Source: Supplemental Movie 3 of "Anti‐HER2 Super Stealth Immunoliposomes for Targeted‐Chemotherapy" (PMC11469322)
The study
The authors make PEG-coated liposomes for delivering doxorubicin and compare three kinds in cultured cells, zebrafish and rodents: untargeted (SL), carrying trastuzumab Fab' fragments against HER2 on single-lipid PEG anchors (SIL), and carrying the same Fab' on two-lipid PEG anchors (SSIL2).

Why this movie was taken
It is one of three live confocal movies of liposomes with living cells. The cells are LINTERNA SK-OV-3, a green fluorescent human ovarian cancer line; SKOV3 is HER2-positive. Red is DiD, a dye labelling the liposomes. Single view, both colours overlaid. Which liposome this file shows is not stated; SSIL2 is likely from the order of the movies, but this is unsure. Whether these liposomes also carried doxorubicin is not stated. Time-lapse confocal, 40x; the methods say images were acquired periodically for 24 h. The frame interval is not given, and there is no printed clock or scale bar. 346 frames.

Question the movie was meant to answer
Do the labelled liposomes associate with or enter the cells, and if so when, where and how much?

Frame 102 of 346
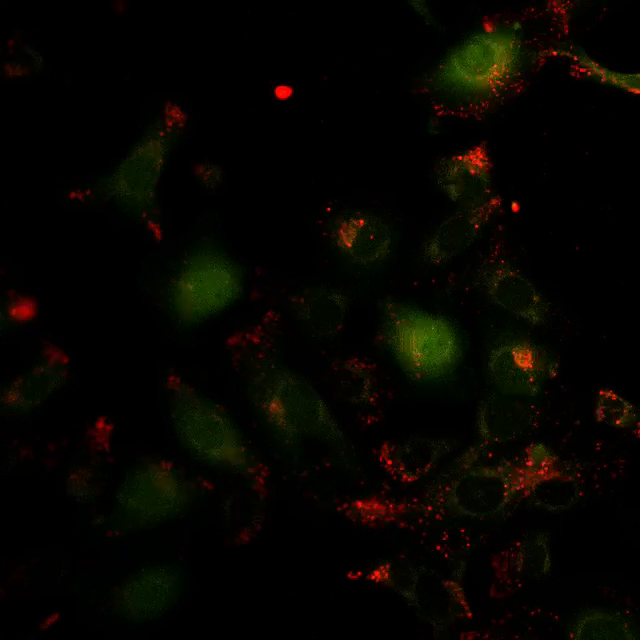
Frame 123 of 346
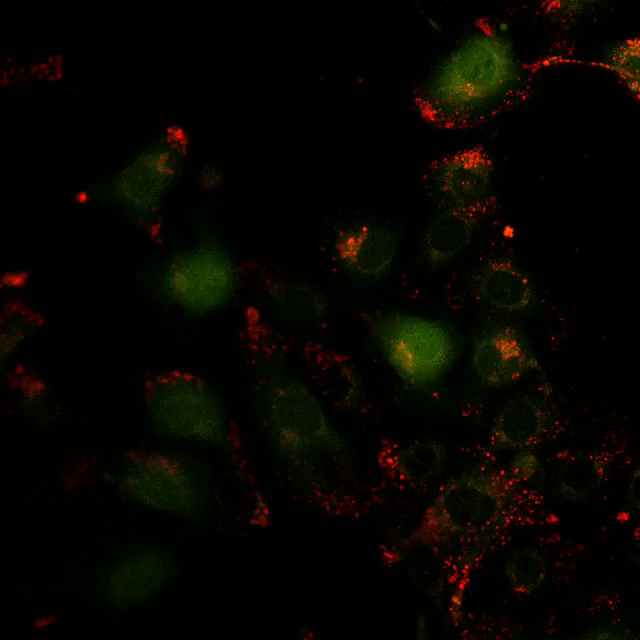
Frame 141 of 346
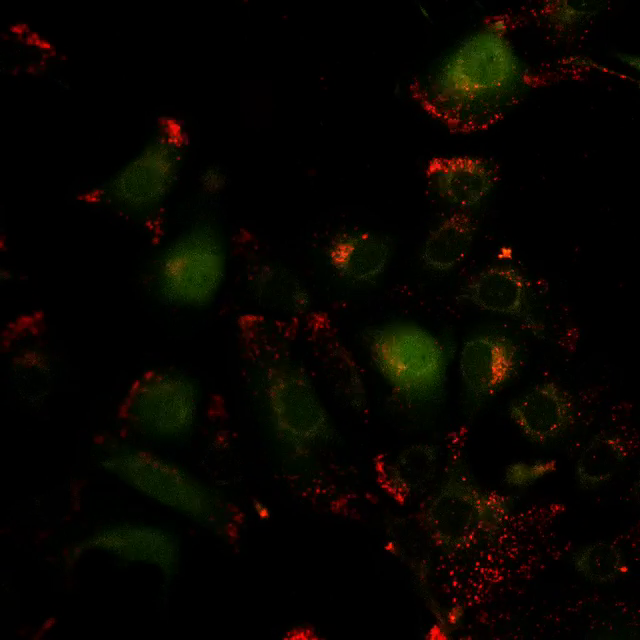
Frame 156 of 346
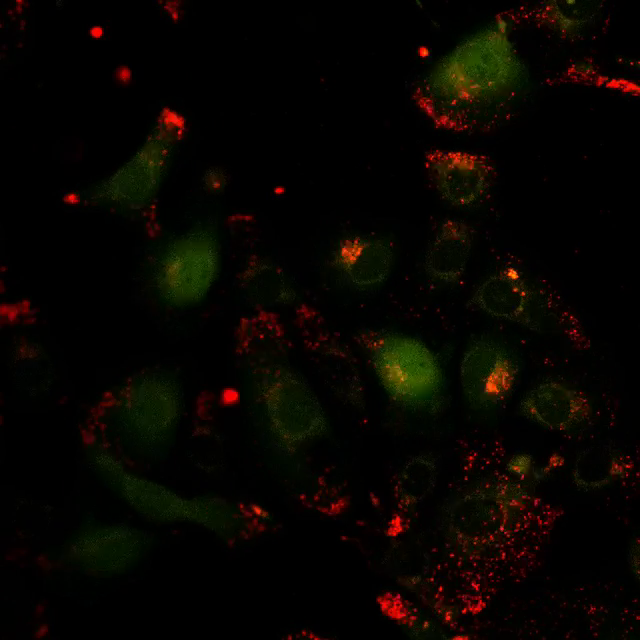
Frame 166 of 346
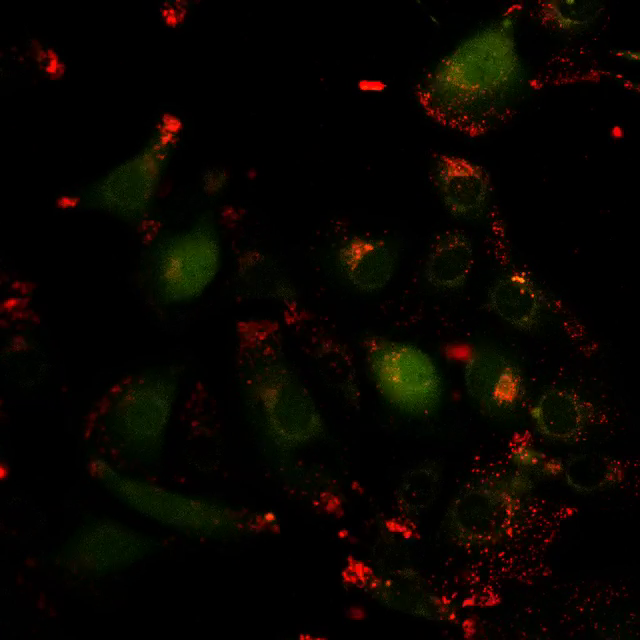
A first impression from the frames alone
Liposome clusters gain signal in the reporter channel in selected places. Seen: the settled body looks like DiD alone around frame 102. It has clear reporter-channel signal by about 139-156 and keeps it to the end. The compact juxtanuclear mass and a small bright spot at the lower spindle cell's tip also carry both signals, while equally bright peripheral clusters stay mostly DiD-only. Inference: this may mark a distinct chemical state of the load. Candidates are lysosomal autofluorescence or lipofuscin, reporter protein delivered by autophagy, a DiD breakdown or photoproduct, or doxorubicin emission if drug was present, which is not stated. Because the shift starts before the aggregate reaches the nucleus, simple arrival in perinuclear lysosomes is not a full explanation.

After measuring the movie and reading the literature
A few liposome clumps slowly gain green signal
One red-dyed liposome clump on an ovarian cancer cell was already faintly green when it appeared and became about two and a half times greener, relative to its red signal, as it came to lie beside the nucleus, while most other clumps stayed red; the cause of the green cannot be told from this movie.

A red liposome clump appears beside a dim ovarian cancer cell at frame 96 and later lies in pieces near the nucleus. The first reader saw it turn from red to orange-yellow and suspected a chemical change. The colour change is real, but rare and without a tested cause.

First, the evidence that limits it. Of 32 linked clusters before frame 255, only 2 gained green strongly and consistently, and 1 lost it; a third, the lower-spindle spot, passes only in a shorter window. Neither other movie shows a matching event. No marker, spectrum or drug-free control is available. After frame 255, 21 of 42 tracks gain green while the field as a whole brightens, so late changes mean little.

The clump was never DiD-only. In its first frames its green/red ratio is 0.21, against a median of 0.034 for 42 equally bright drifting clumps. It dips to 0.15, unexplained, climbs to 0.27 by frames 131-141 on ground with almost no green, reaches 0.36 as it breaks up, and is nearly flat from 166 to 250. The clipped-red fraction barely changes and unclipped pixels also rise. The two refutations offered, red saturation and overlap with bright cytoplasm, therefore do not explain it alone, although bleed-through in a compressed, clipped overlay is not excluded.

The comparison clusters differ from the first account. The compact juxtanuclear mass changes only slightly before about 255, and yellow perinuclear signal is present in dim cells at frames 1-10. The spindle-tip spot does carry both colours and rises to about 0.28. A peripheral cluster at the left cell's tip, nominally red-only, reaches 0.42.

The best guess, at about 40%, is a mixed, dye-dense clump taken up and processed by the cell. Uptake, lysosomes and debris are inferred. That most held clusters stay red speaks against a general rule. Dye breakdown, bleed-through, reporter uptake and doxorubicin remain; nucleus and surroundings brighten together, so there is no clear drug signature.

The source paper does not discuss it in the text read or the figures opened. The nearest precedent, PMC6642191, reports intracellular liposome-borne quantum dots gaining green while extracellular clusters stay red. What is left is one tracked DiD example, useful as a caution that yellow in such overlays need not be liposomes overlapping reporter.

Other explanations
1. DiD breakdown or photoproduct, about 20%. For: red-dye photoblueing on confocals, blue-shifted cyanine products. Against: Movie 1 objects stay at 0.02-0.06 over long imaging and low-background bodies stay at 0.05-0.07 to frame 260; turnover of those bodies is unknown. A compartment-dependent reaction is not excluded.

2. DiD bleed-through hidden by red clipping in a very dense clump, about 20%. For: green follows red in the body; about 20% of pixels clipped; 9 of 32 tracks start above 0.15, so a raised ratio alone is not unusual. Against: equally saturated drifting clumps are near 0.03, unclipped pixels rise, clipped fraction hardly changes. An 8-bit compressed overlay cannot exclude it.

3. Reporter protein entering by autophagy, about 7%. Against: green on arrival; GFP is efficiently degraded in mammalian lysosomes. Reporter identity is not given.

4. Doxorubicin dequenching, about 7%. For: the paper measures release by dequenching at 584 nm; nuclear green rises 12 to 44. Against: surrounding ring rises 11 to 36; drug in these DiD liposomes is not stated; under 1% release in 16 h at pH 5.5 in buffer.

5. Overlap with reporter-bright cytoplasm or focus/brightness change as full cause, about 6%. Against: ring green 0-2 while the ratio climbs from 0.15 to 0.27. It probably matters for the population and the late phase.

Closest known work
PMC6642191 (opened passages), nearest: liposome-carried red quantum dots give intracellular spots stronger in green than red, attributed partly to degradation, while extracellular clusters stay red. Same: inside/outside colour contrast. Differs: quantum dots, cockroach gland cells, two-photon. Left as new: only a time course of one tracked DiD clump.
PMC11936020 (opened passages): dual-labelled DiD liposomes, label separation in cells; second colour is an added dye.
PMC11543600 (opened passages): far-red dye photoblueing in confocal/STED; the passages do not measure DiD.
PMC4814926 (opened passages): cyanine photoconversion by two-photon light; cites one-photon DiR conversion.
PMC9385206 (opened passages): GFP degraded in mammalian lysosomes.
PMC5412314 (not opened; search listing): lipofuscin-like autofluorescence over seven days in pigment epithelium.

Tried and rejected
Other-movie ratios near 0.99 came from the white printed clock; masked and near-equal red/green objects excluded. The hand-seeded juxtanuclear track is void before frame 99. Frames 149-151 of the settled track omitted: a drifting clump crosses. Saturation alone tested with unclipped pixels and drifting clumps. Overlap alone tested by ring green and background bins: at ring green 8-15, other bodies' median is 0.10, settled body 0.37. Doxorubicin test by nucleus versus ring was inconclusive. The claim that held clusters in general gain green was tested by linking and rejected: 2 of 32. The spindle track is unreliable after about 236 (ratio falls to 0.065 at 244 with red dimming). First script failed on an import.

